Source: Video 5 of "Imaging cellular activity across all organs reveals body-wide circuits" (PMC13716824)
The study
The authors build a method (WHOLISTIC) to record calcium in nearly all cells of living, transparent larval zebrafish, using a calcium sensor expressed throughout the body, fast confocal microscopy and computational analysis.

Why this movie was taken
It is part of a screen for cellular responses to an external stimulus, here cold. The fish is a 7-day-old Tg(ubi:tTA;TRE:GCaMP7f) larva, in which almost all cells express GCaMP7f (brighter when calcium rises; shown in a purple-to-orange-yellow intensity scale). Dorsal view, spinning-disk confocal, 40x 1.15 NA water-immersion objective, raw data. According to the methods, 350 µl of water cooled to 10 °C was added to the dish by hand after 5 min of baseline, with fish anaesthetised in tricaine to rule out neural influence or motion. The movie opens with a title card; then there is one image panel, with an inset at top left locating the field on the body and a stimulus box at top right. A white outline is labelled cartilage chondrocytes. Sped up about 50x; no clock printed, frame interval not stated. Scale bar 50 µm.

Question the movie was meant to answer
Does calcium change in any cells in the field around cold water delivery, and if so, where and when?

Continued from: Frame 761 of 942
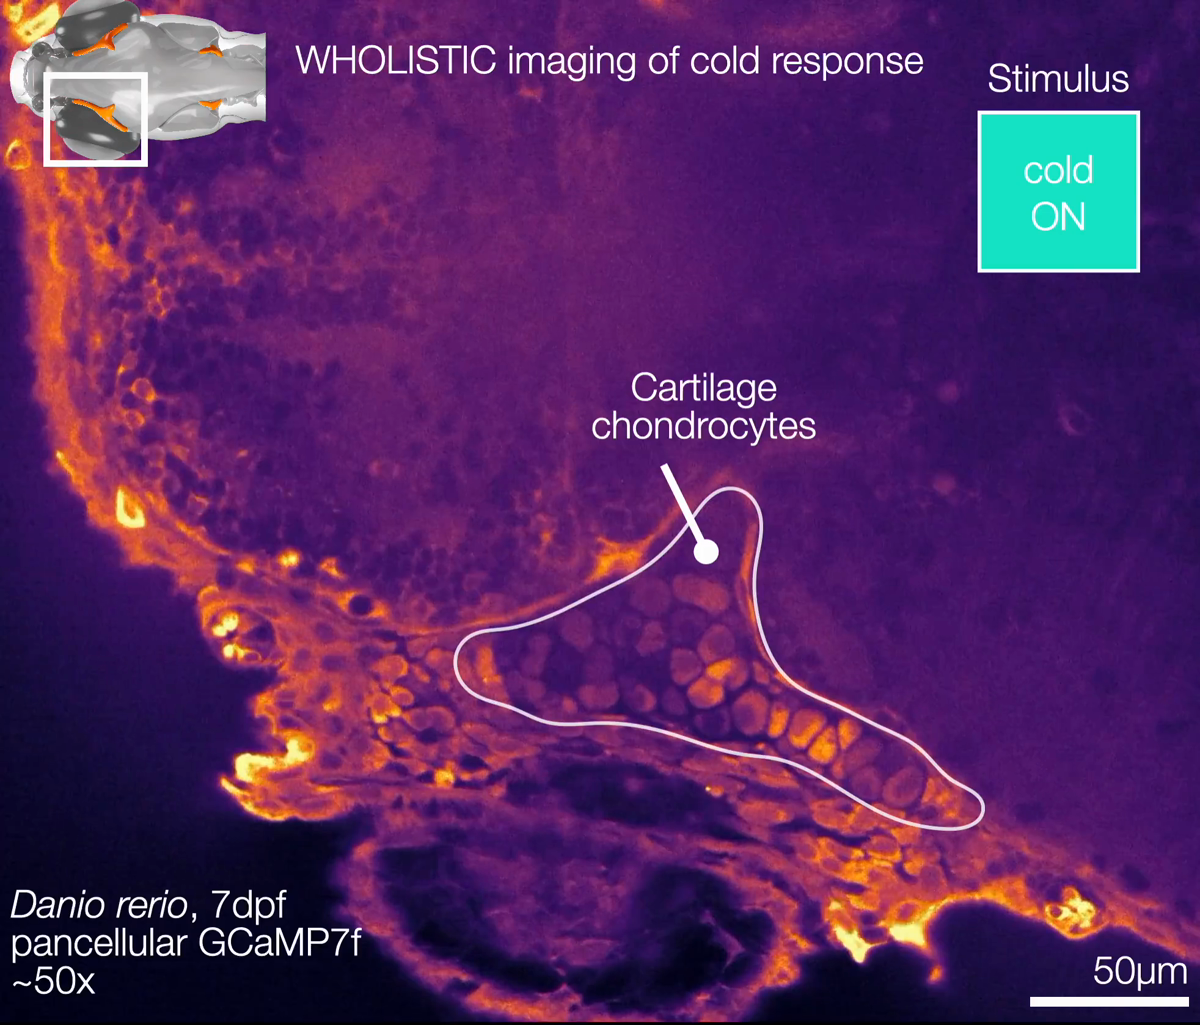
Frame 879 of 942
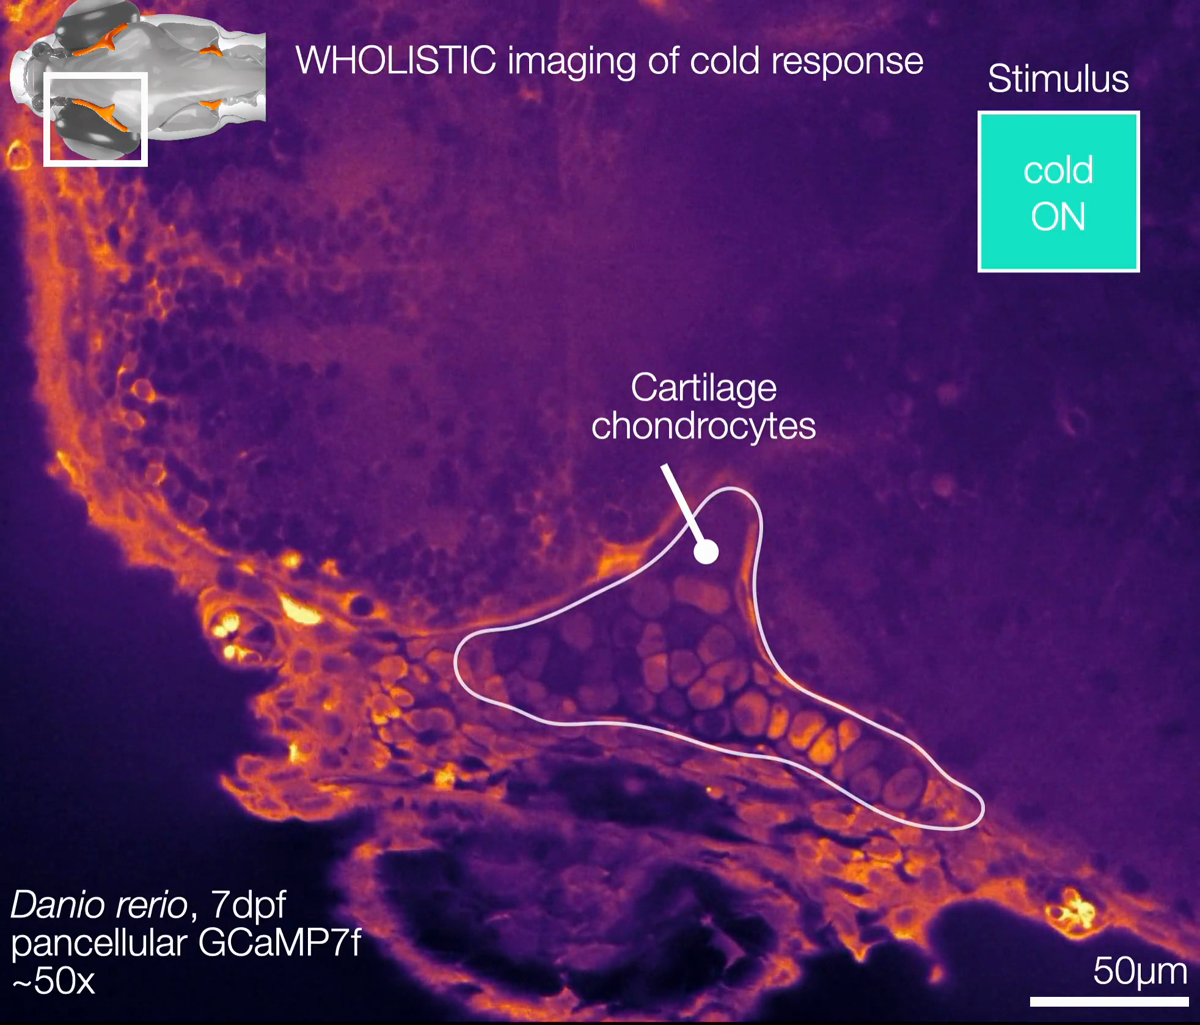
The chondrocytes are settling back toward rest with the cold still marked on, with no second collective rise. The cells that had re-fired near the apex and at the head-side tip clear their calcium, while a short row in the tail-side arm stays moderately bright. Bright cells were present in that arm before cooling, so persistent expression or resting calcium could explain it as well as slow recovery. One faint chondrocyte in the body brightens alone over the last minute, slowly, like the apex cell before the cold; a small focal change could add to it.

The skin returns to small, local transients. Its signal beside the second neuromast fades. Below the first neuromast, a small focus swells into a saturated patch within about half a minute at usual playback, then largely clears as quickly. The patch overlaps skin that was bright about two minutes earlier, so any refractory period there is short. Such expansion and retreat fits calcium release shared between a few neighbours, without relay far beyond. An elongated cell near that neuromast lights separately at the end. These events resemble pre-cold activity and need no continuing cold trigger. The neuromasts, including the rim cell that was active earlier, stay steady.

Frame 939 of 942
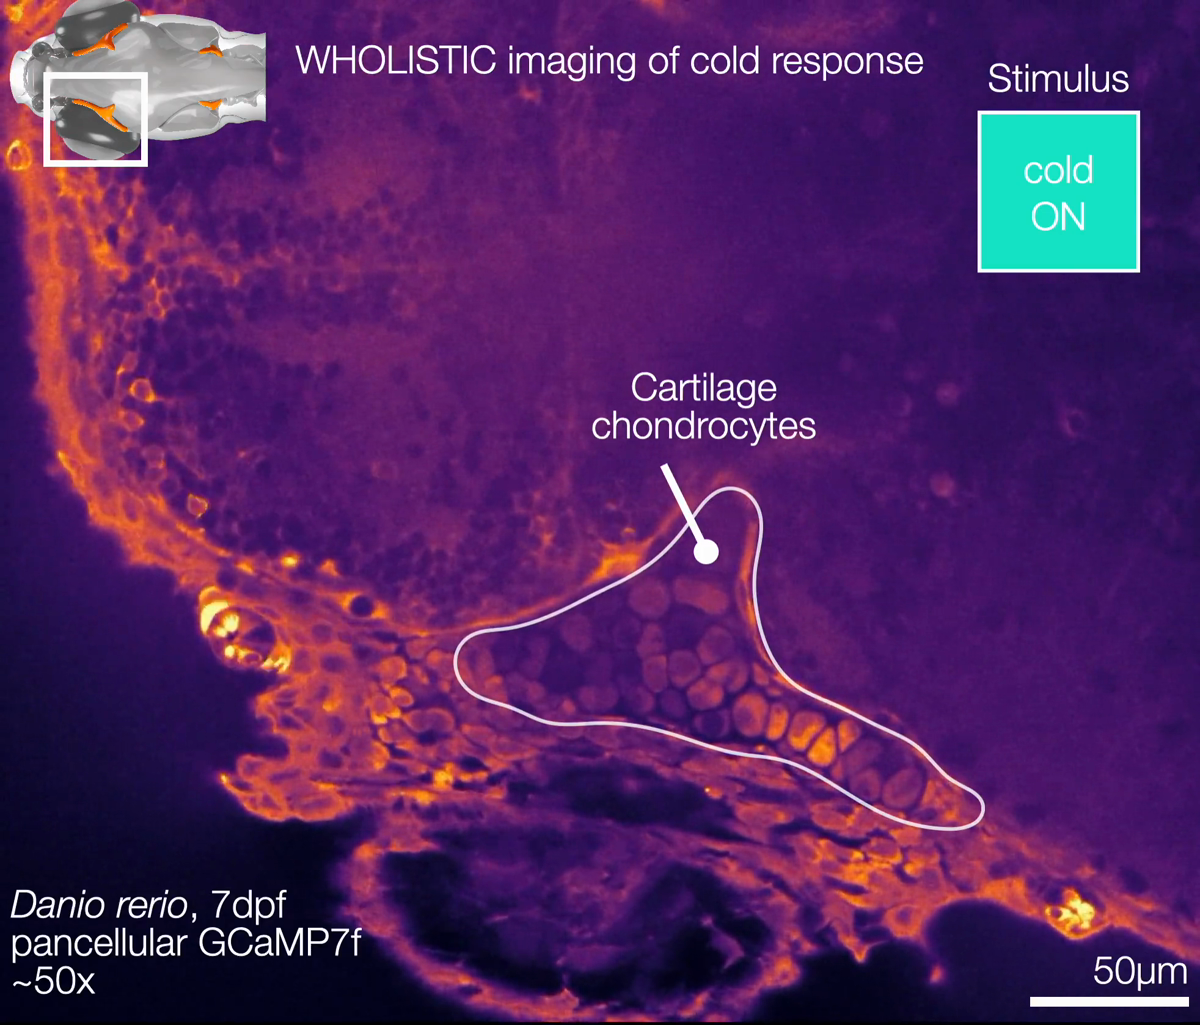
The chondrocytes have settled close to a steady state with the cold still marked on. Over about 100 seconds, at usual playback, none newly fires, the single body cell that had risen begins to decline, and the tail-side row holds its moderate signal. That steadiness favours high sensor expression or resting calcium over unfinished recovery.

The first neuromast's rim is active again. The same crescent-shaped cell that fired before brightens within about 35 seconds, fluctuates and is still high at the end, and the spot on the rim toward the eye lights twice, briefly. Repetition in the same places suggests recurrent activity of these cells. Their position suggests mantle or supporting cells more than the central hair cells. This comes minutes after water delivery, with no clear eye jump or forebrain burst, so stirring or movement is an unlikely trigger. The elongated cell beside it clears as the crescent brightens, but relay between them is only a guess. Neighbouring cells at the forebrain's edge flash one after another, each with a dark nucleus and each brief.

Across the movie, the chondrocytes' collective transient is the clearest response timed to cold; whether they sense temperature directly remains untested here.

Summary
Resting cells hold cytosolic calcium low, and GCaMP7f brightens when channels or stores raise it. Live baseline starts near frame 327; before that one image is held. At 30 frames per second it lasts about 4.5 minutes, close to the stated 5, so that rate is used below. Before cooling, one chondrocyte near the apex raises its calcium and holds it (frames 411-487), a tail-side one falls and recovers, and patches of probable keratinocytes fire and recover. Cold is marked on by frame 489. The chondrocytes stay quiet through frame 503, then most rise to display saturation by frame 507, about 25-30 seconds after delivery. In that same image the forebrain brightens and the eye tissue jumps 2-3 µm. A few chondrocytes join one image later. Half the rise clears in about 80 seconds, but a tail-side row is still saturated at frame 575. From then a slow calcium wave crosses the skin. A few chondrocytes re-fire at frames 675-683, and by frame 939 the cartilage is mostly dim. Why the calcium falls is not shown: the cold marker gives delivery, not tissue temperature.

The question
Yes: calcium rises in most chondrocytes of the outlined cartilage, in both arms and the body, shortly after cold delivery. Frames 489-507 show the onset, 507-575 the uneven recovery, and 939 the return to low signal. Forebrain patches and scattered cells rise at the same time but quieten sooner. Skin and neuromasts barely change at onset, which argues against a general sensor artefact. The later skin wave cannot be assigned to cold.

The movie answers where and when clearly for this one field and fish. It only partly supports cold as the direct cause: there is no room-temperature water control, thermometer or repeat, and neural activity and tissue movement coincide with onset despite tricaine. It does not show the mechanism.

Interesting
1. Forebrain brightening and an eye jump accompany the collective rise (frame 507). They recur, weaker, at frame 671, nearly five minutes later, one image before about five chondrocytes re-fire. A weaker forebrain burst at frame 595 brings no chondrocyte rise. Movement may therefore load and fire the cartilage, or cold may drive all three. I am confident of the coincidence, not of cause. Paralysing the fish, moving the eye without cooling, and blocking TRPV4 or cold-gated channels would test it.

2. The skin relays a wave at roughly 1-2 µm per second (frames 571-643). Recovery is uneven: one patch clears in about 40 seconds, while the margin that lit first stays saturated for minutes. Released ATP or gap junctions could carry it. The wave is clear; its trigger is not. Adding room-temperature water, with purinergic or gap-junction blockers in separate fish, would separate the causes.

3. A crescent-shaped cell on the first neuromast's rim fires as the skin wave passes (frames 583-591), again at 651-703, and from 883 to the end, with no comparable event before cold. It may be a mantle or supporting cell signalling independently of hair cells. The repetition is clear; the identity is a guess. Cell-type markers, volumetric imaging and hair-cell ablation would test it.

